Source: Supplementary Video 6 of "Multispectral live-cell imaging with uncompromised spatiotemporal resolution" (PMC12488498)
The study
The authors combine an eight-camera detection module, which splits emitted light by wavelength, with an iterative spectral unmixing algorithm (RLSU) that assigns the light to individual fluorophores in living cells.

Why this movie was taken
It is part of the attempt to extend spinning-disk confocal imaging from single planes to repeated volumes over time. The cells are most likely U2OS (the line the paper uses with this plasmid), expressing the ColorfulCell plasmid. Left panel: colour merge of five unmixed channels, labelled plasma membrane (blue; Cerulean), mitochondria (red; mAzamiGreen), Golgi (green; Citrine), ER (brown; mCherry) and peroxisomes (magenta; iRFP670). These are display colours, not emission colours. The plasmid also encodes nuclear TagBFP, which is not in the colour key. Right panel: a plot of normalised intensity against frame number (1 to 16) for the same five channels. The printed clock runs from 0 to 675 s, about 45 s per frame if evenly spaced. How the volumes are displayed and the scale bar length are not stated.

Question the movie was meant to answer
How do the labelled compartments and their fluorescence signals behave during repeated volumetric spinning-disk imaging?

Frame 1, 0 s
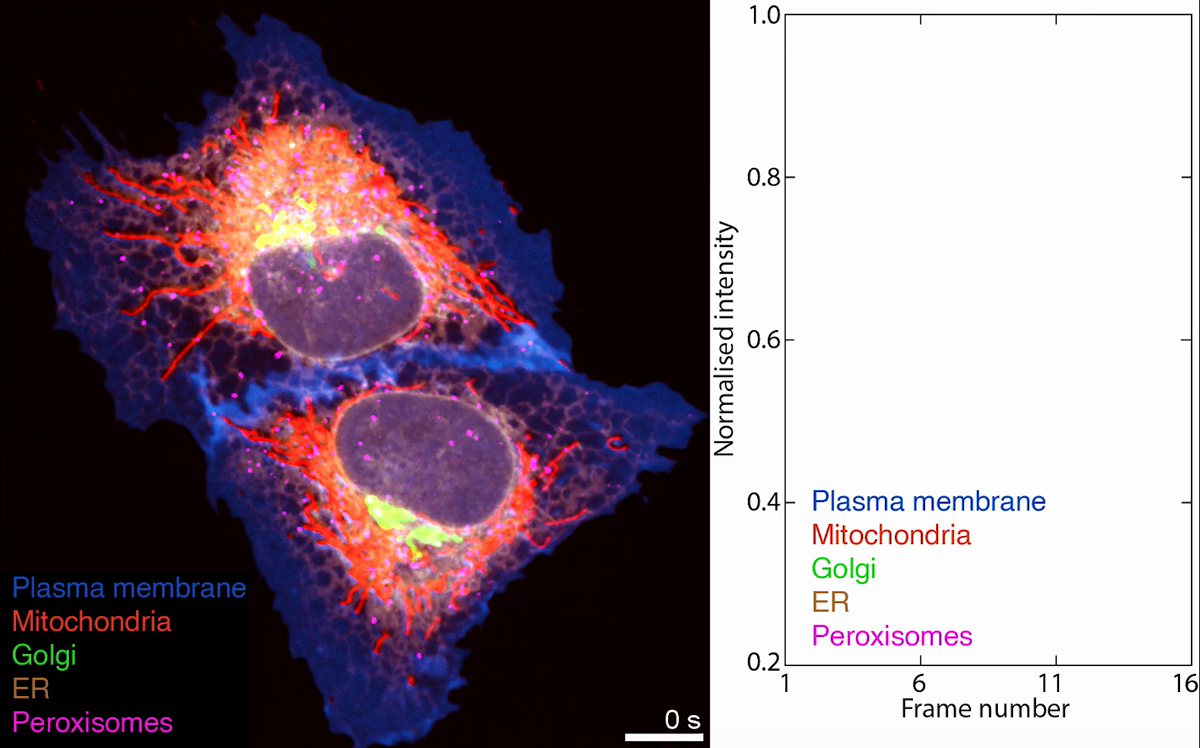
Two neighbouring cells, probably U2OS, are in interphase, each with one intact nucleus outlined by the ER marker, because the outer nuclear membrane is continuous with the ER. From there the ER spreads into a polygonal network of tubules and three-way junctions across the thin periphery, as expected of a healthy sheet-and-tubule system. Mitochondria crowd around the nuclei and send long tubules outward, probably along microtubules, which in other cells carry and position them. The Golgi sits beside each nucleus on the side facing away from the neighbour, as a compact ribbon in the lower cell and more broken-up clusters in the upper one. Peroxisomes are separate puncta throughout the cytoplasm; those apparently inside the nuclei, like the few mitochondria there, probably lie above or below them in a projected volume. The plasma membrane marker spans the broad lamellae and strengthens at the cell–cell border, where membranes probably overlap or fold.

Repeated volumes will test whether these compartments keep their shape and motion under light exposure, and how much signal each marker loses. The plot is still empty, so this is the baseline; fading could reflect bleaching rather than loss of an organelle.

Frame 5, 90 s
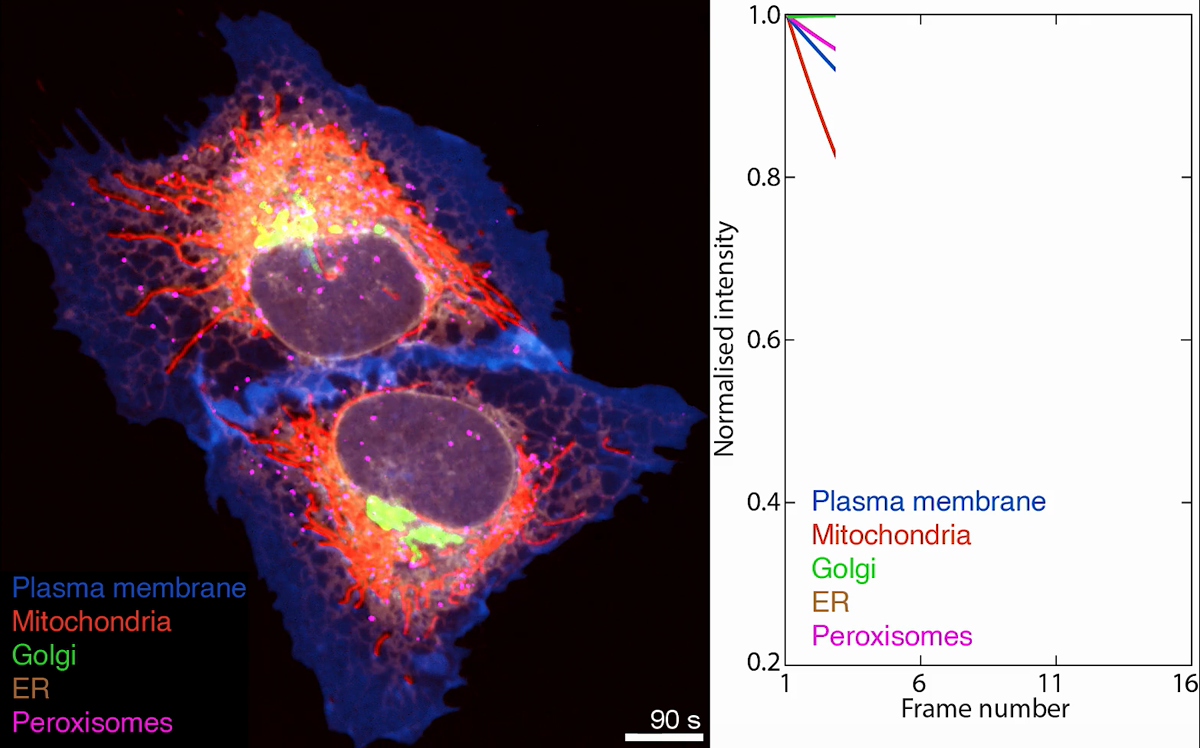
The cells keep their organelles intact while the markers lose signal at very different rates, which points to photobleaching rather than organelle loss. Mitochondrial signal falls to about 0.91 and then 0.83, a near-constant fractional loss per volume, as first-order bleaching of mAzamiGreen would give. Yet the mitochondria stay tubular, with no widespread fragmentation or swelling. A change in the matrix, such as pH, could contribute, but intensity alone cannot exclude it. Plasma membrane signal drops to about 0.93 and peroxisomes to 0.96, while the Golgi holds near 1.0; the ER trace cannot be read separately, possibly because it is overlapped.

Motion continues meanwhile. In the lower cell's lamella a hooked mitochondrion uncurls, probably pulled by motors on microtubules, and peroxisomes shift more in the periphery than over the nuclei. The upper cell folds one stretch of its free edge into a membrane-rich ridge as that edge draws back, as a ruffle lifting off a retracting margin would. Its Golgi sends a thin strand out over the nucleus, and membrane folds at the cell–cell border remodel.

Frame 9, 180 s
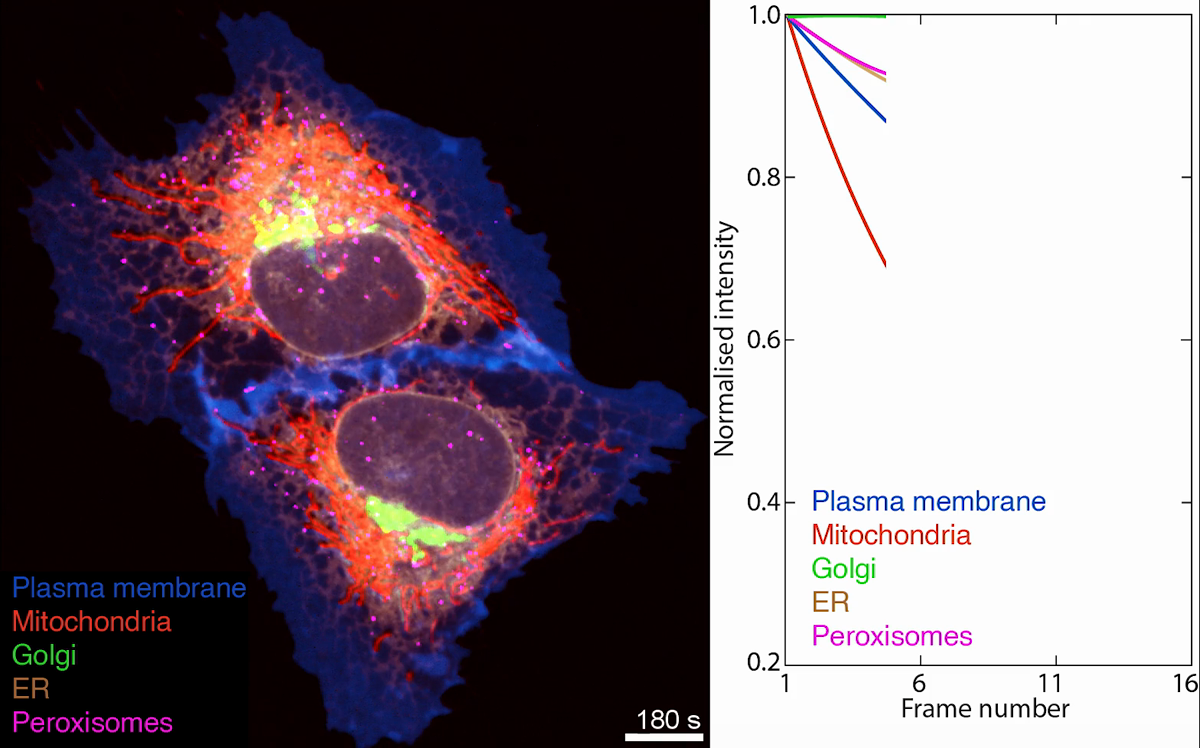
Bleaching continues along the course already set, and the organelles show no widespread structural damage. Mitochondrial signal falls to about 0.69, losing roughly 9% per volume, which is still close to first-order loss of mAzamiGreen. The mitochondria remain long tubules, and the lower cell's hooked one has straightened out. The ER trace can now be read at about 0.92, just under peroxisomes at 0.93, so it was probably hidden beneath that trace earlier. Both losses are slowing, perhaps because a bleach-prone fraction is used up first. The plasma membrane reaches about 0.87. The Golgi stays near 1.0; fresh Citrine synthesis is unlikely to balance bleaching so exactly in minutes, so photostability or an unmixing bias is likelier.

The upper cell's marginal ridge leaves the edge and becomes a membrane-rich patch just behind it, while the edge there has withdrawn by about a tenth of a nuclear width. This is how a ruffle folding rearward would look, since linear ruffles assemble at the leading edge (PMC11507850). Elsewhere the outlines hold. The Golgi strand over the upper nucleus thins but keeps its place beside a mitochondrion, perhaps in a nuclear groove.

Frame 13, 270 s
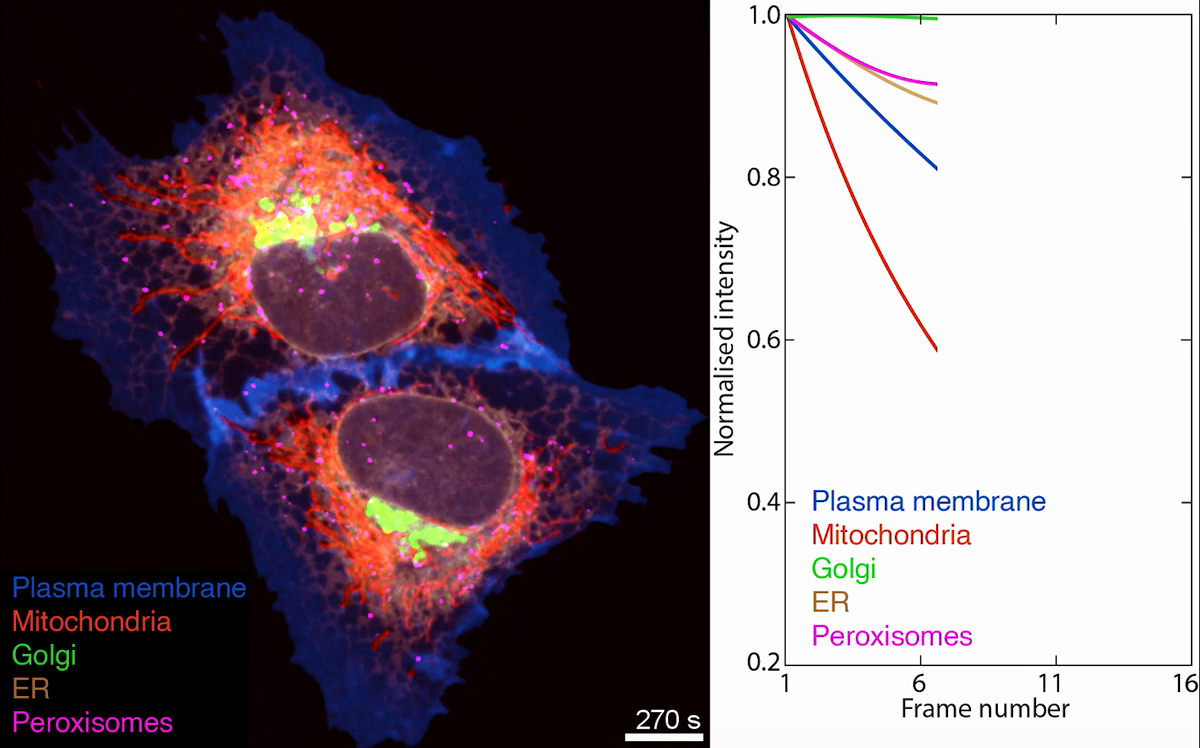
The cells keep reshaping their organelles locally while bleaching continues, still with no sign of general light damage. In the lower cell's lamella, an outlying mitochondrion that was extended now bends back into a hook. Microtubule motors pulling unevenly, or a free end relaxing, could do this; its neighbours stay tubular, which argues against general fragmentation from photostress. In the upper cell's periphery, a mitochondrion with a small swelling near its end shortens its thin tip toward that swelling. The lower Golgi's hanging branch keeps its reach. Beside the upper nucleus, a small Golgi element moves against its neighbour until the two appear joined, while the main ribbons stay put. The ruffle patch persists behind the upper cell's edge, which draws back only slightly more.

Mitochondrial signal reaches about 0.59, losing roughly 8% per volume, slightly less than before. The plasma membrane falls to about 0.81. Peroxisomes nearly level off at 0.91–0.92 while the ER continues to 0.89, so their losses now diverge. The Golgi dips only just below 1.0. The traces are smooth enough to be fits, so the peroxisome plateau may not be real.

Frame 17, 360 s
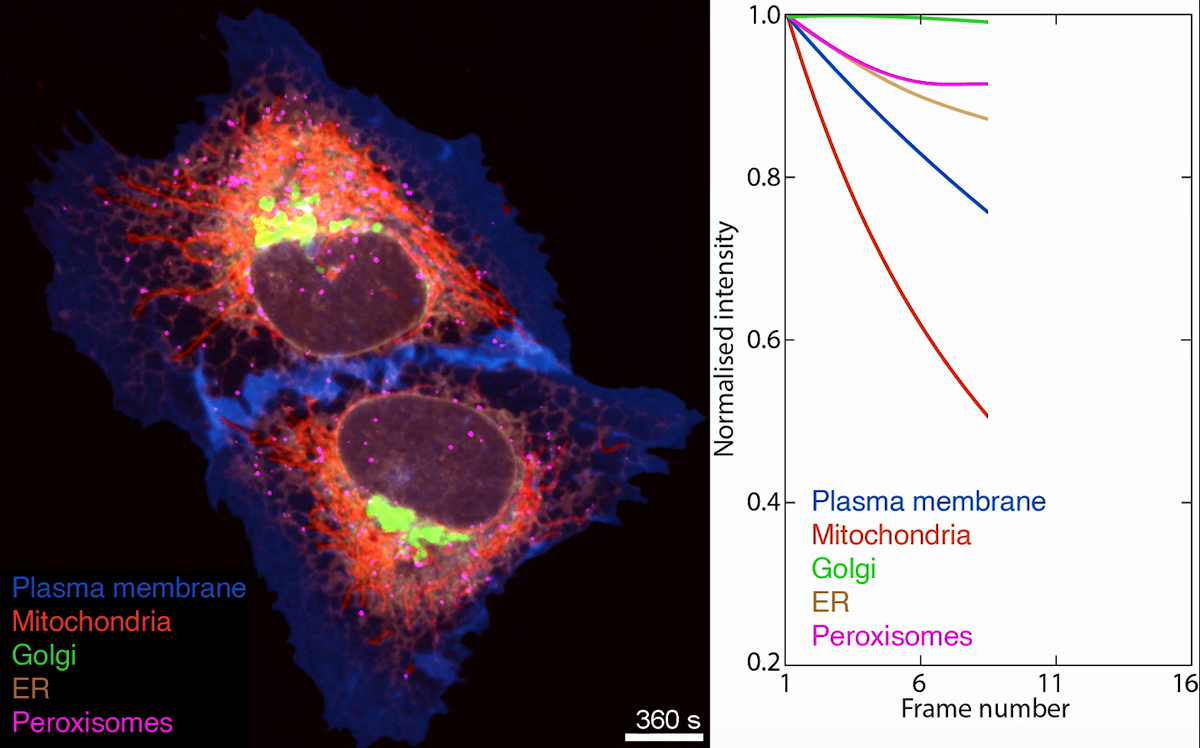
One upper-cell mitochondrion draws its thin tip back completely into the swelling behind it, leaving a rounded end with a dim centre. The centre could be a tiny loop or a swollen matrix, and this could be ordinary tip retraction or an early local light effect. In other cells, light exposure can produce reversible expanded mitochondrial segments (PMC11853634), but the other long mitochondria here stay tubular. The lower cell's mitochondrion remains bent, slightly more open than before. Its first hook straightened completely, so its bending is reversible, as expected from motor pulling and elastic relaxation.

The lower Golgi's branch keeps its reach, while the ribbon beside its base begins to narrow into lobes. The two joined Golgi elements along the upper nucleus stay together, and the strand over that nucleus grows patchy. Peroxisomes over the lower nucleus barely move.

Mitochondrial signal reaches about 0.51, now losing 7–8% per volume. That gradual slowing fits single first-order loss poorly and suggests a more resistant mAzamiGreen fraction or residual background. Plasma membrane signal, at 0.76, fits first-order loss better, at a steady 3–4% per volume. The ER falls to 0.87 and the Golgi to 0.99, while peroxisomes stay near 0.915.

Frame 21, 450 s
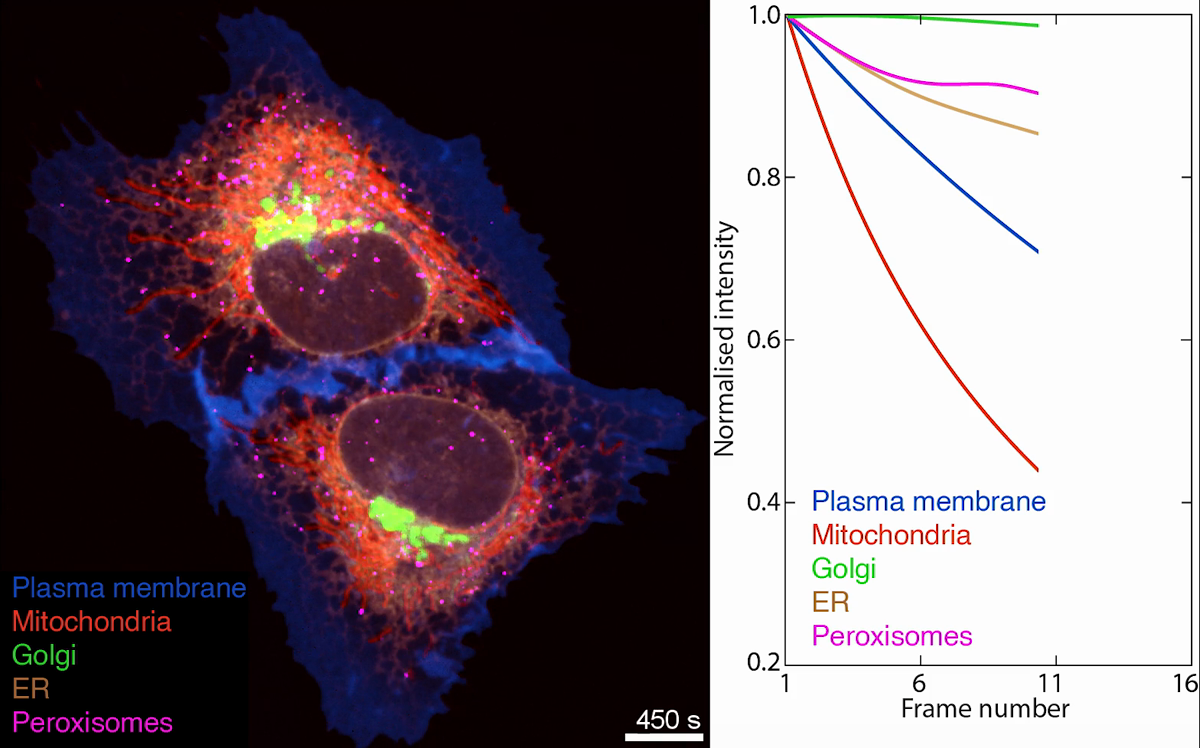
The cells keep their overall organelle layout while the markers continue to bleach. Mitochondrial signal falls to about 0.44, still roughly 7% per volume, yet long tubules persist around both nuclei and in the upper cell's periphery, so most of this loss is probably bleached mAzamiGreen rather than lost mitochondria. Thin peripheral mitochondria dim clearly; the dense perinuclear mass seems to fade less only because its display starts saturated.

Peroxisome signal turns down again, to about 0.90, so the earlier levelling-off was not a stable resistant pool of iRFP670. Uneven bleaching, peroxisomes moving relative to the sampled volume, or curve smoothing could explain it. Plasma membrane reaches 0.71 and ER 0.855, while the Golgi stays at 0.99.

The lower Golgi's far half pinches into separate-looking lobes beside the base of its branch, and the branch's neck narrows while its free end stays in place. Membrane bridges there are probably thinning, while the larger half of the ribbon stays anchored. The lower cell's lamellar mitochondrion tightens its hook again, so its bending is repeated. The upper cell's rounded mitochondrial end persists, and peroxisomes over the nuclei barely move.

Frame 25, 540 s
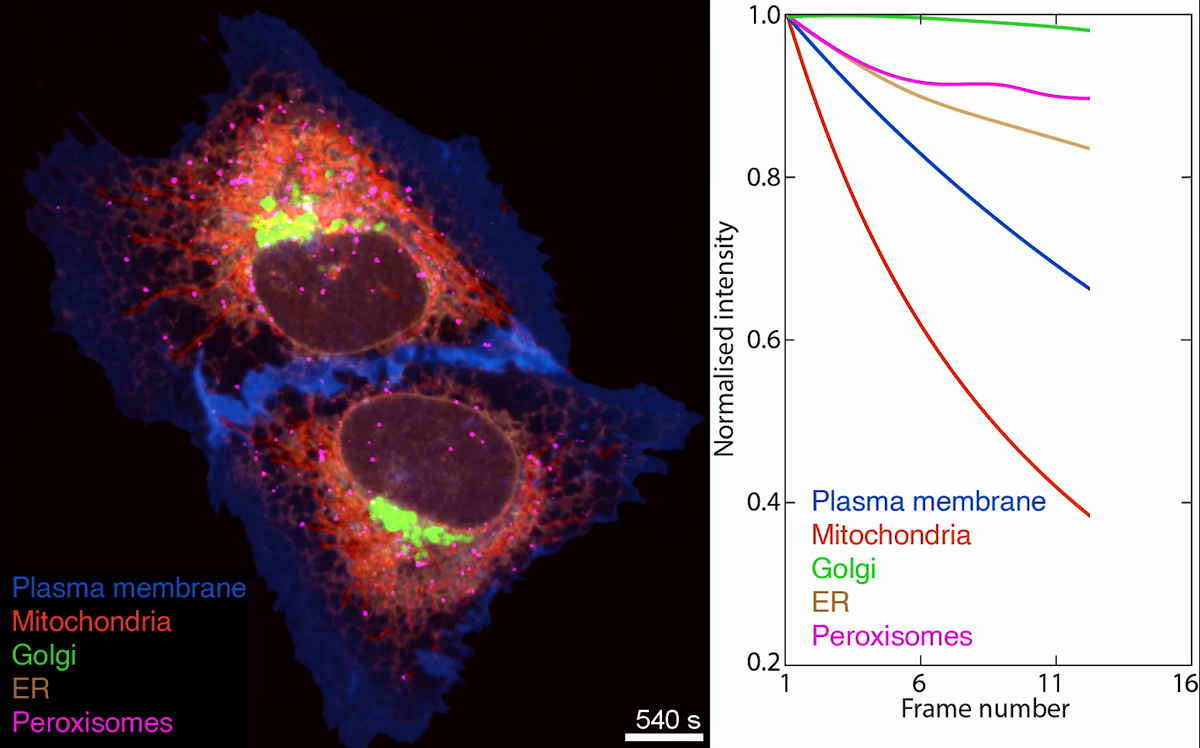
The Golgi loses several of its thin connections, while the main ribbons stay in place. The strand over the upper nucleus breaks up, leaving only a small element where its tip had been. Along that nucleus, the two joined elements part again, so three small elements now lie in a row. The free end of the lower Golgi's branch looks cut off as its neck fades. In other work the ribbon is a balance between forming and cleaving connecting tubules (PMC9263219), so this could be normal remodelling; loss of thin, dim bridges from detection is also possible. Long mitochondria persist around both nuclei, the lower cell's lamellar one stays hooked, and peroxisomes over the nuclei barely move.

Mitochondrial signal reaches about 0.38, now losing about 7% per volume compared with 10% at first, which further supports a more bleach-resistant mAzamiGreen fraction or residual background. Plasma membrane falls to 0.66 at its steady pace and the ER to about 0.835, while peroxisomes flatten again near 0.90. That second pause makes their trace stepwise, which suggests sampling or curve smoothing rather than iRFP670 chemistry.

The Golgi slips to 0.98, falling faster than at the start. Simple bleaching would be steepest early, so photostability alone no longer explains the initial plateau; shifting spectral crosstalk or some Citrine maturation may have partly offset the loss.

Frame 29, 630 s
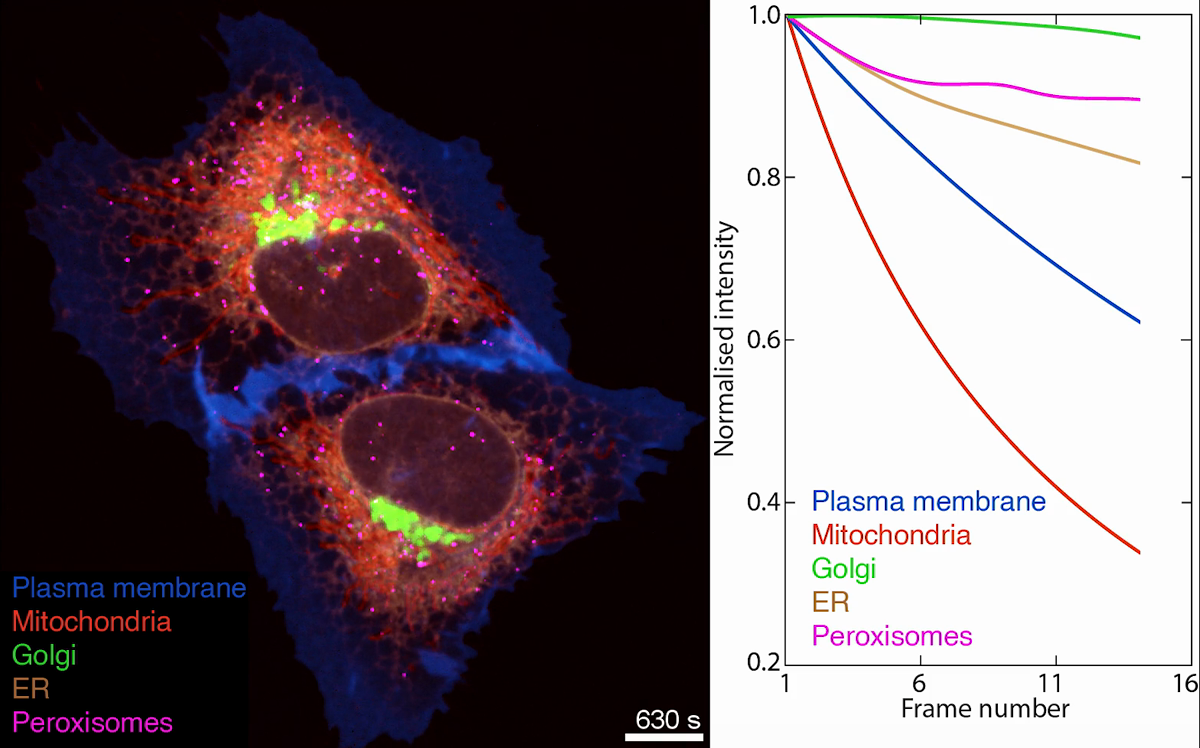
The cells still keep their gross architecture after 15 volumes, so the accumulated light dose has not visibly disrupted it. Mitochondria remain long tubules beside both nuclei, the ER keeps its polygonal network, and the cell edges hold. This argues against severe acute phototoxicity, although subtler effects on respiration or redox state would not show here.

The small Golgi elements along the upper nucleus stay apart, and the middle one becomes smaller and dimmer. The cluster rising from the upper ribbon divides into two pieces. The lower Golgi's far half remains a chain of lobes, with the end of its branch barely connected or detached. Thin connecting membranes may have been severed, become too dim or left the sampled volume. The main ribbons hold, so this is not general Golgi dispersal. The hooked mitochondrion in the lower cell's lamella becomes a U.

Mitochondrial signal reaches about 0.34, now losing 6–7% per volume, continuing the slowdown expected from a resistant mAzamiGreen fraction or residual background. Plasma membrane falls to 0.62 and ER to 0.82, while peroxisomes stay flat near 0.895. The Golgi drops to 0.97, still accelerating, which again suggests that something offset Citrine bleaching early on.

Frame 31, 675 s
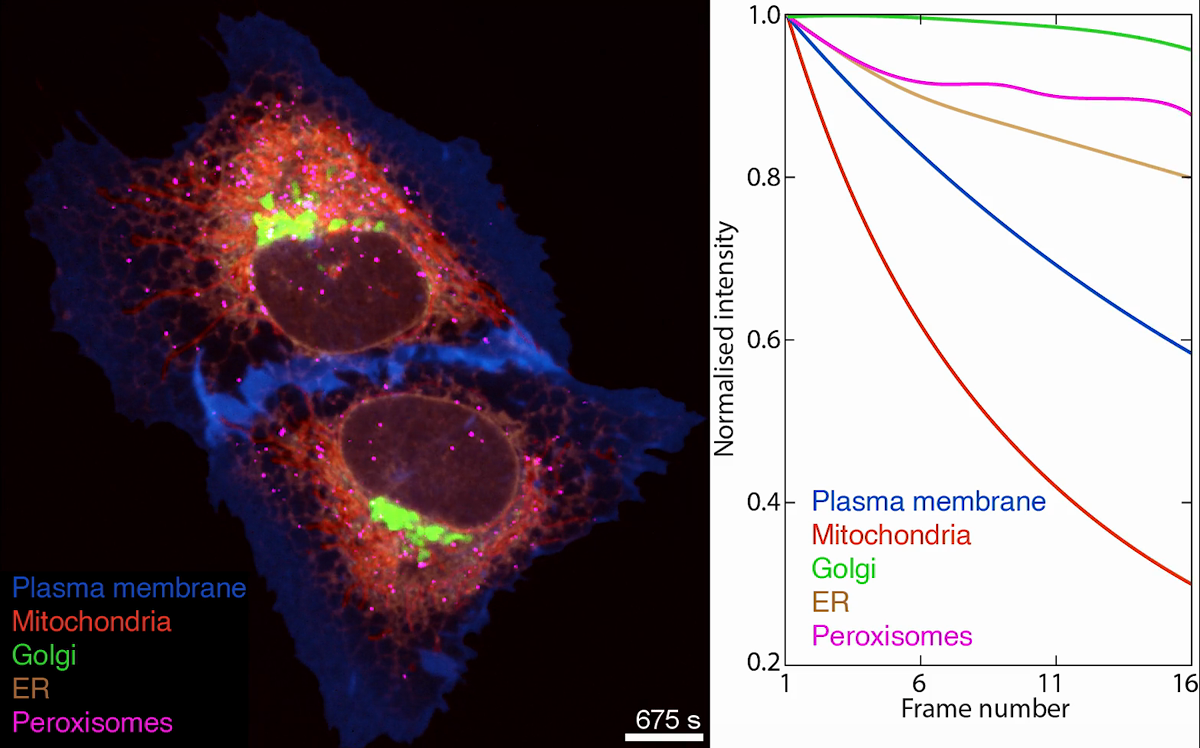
The cells finish the series with their overall architecture intact, so about 11 minutes of repeated volumes caused no visible organelle collapse. Mitochondria are still long tubules, the ER network and nuclear outlines persist, and the cell edges hold. The outlying mitochondrion in the lower cell's lamella changes from a U to a compact, forked shape; a short branch, or movement while the volume was being taken, could give this. The small Golgi elements along the upper nucleus stay separate, and the lower Golgi keeps its lobed far half. Small membrane-marker streaks persist over the lower nucleus, probably folds of the upper cell surface.

Mitochondrial signal ends near 0.30, plasma membrane 0.585, ER 0.80, peroxisomes 0.88 and Golgi 0.96. The drawn traces had lagged the clock by almost one volume and now catch up, so this drop is not faster mitochondrial bleaching: it remains about 6% per volume. Peroxisomes fall again after their plateau, further evidence against a stable iRFP670 pool. Golgi loss still accelerates, but curve smoothing could exaggerate both endings. The spread among markers fits fluorophore-specific bleaching better than shared cell damage.

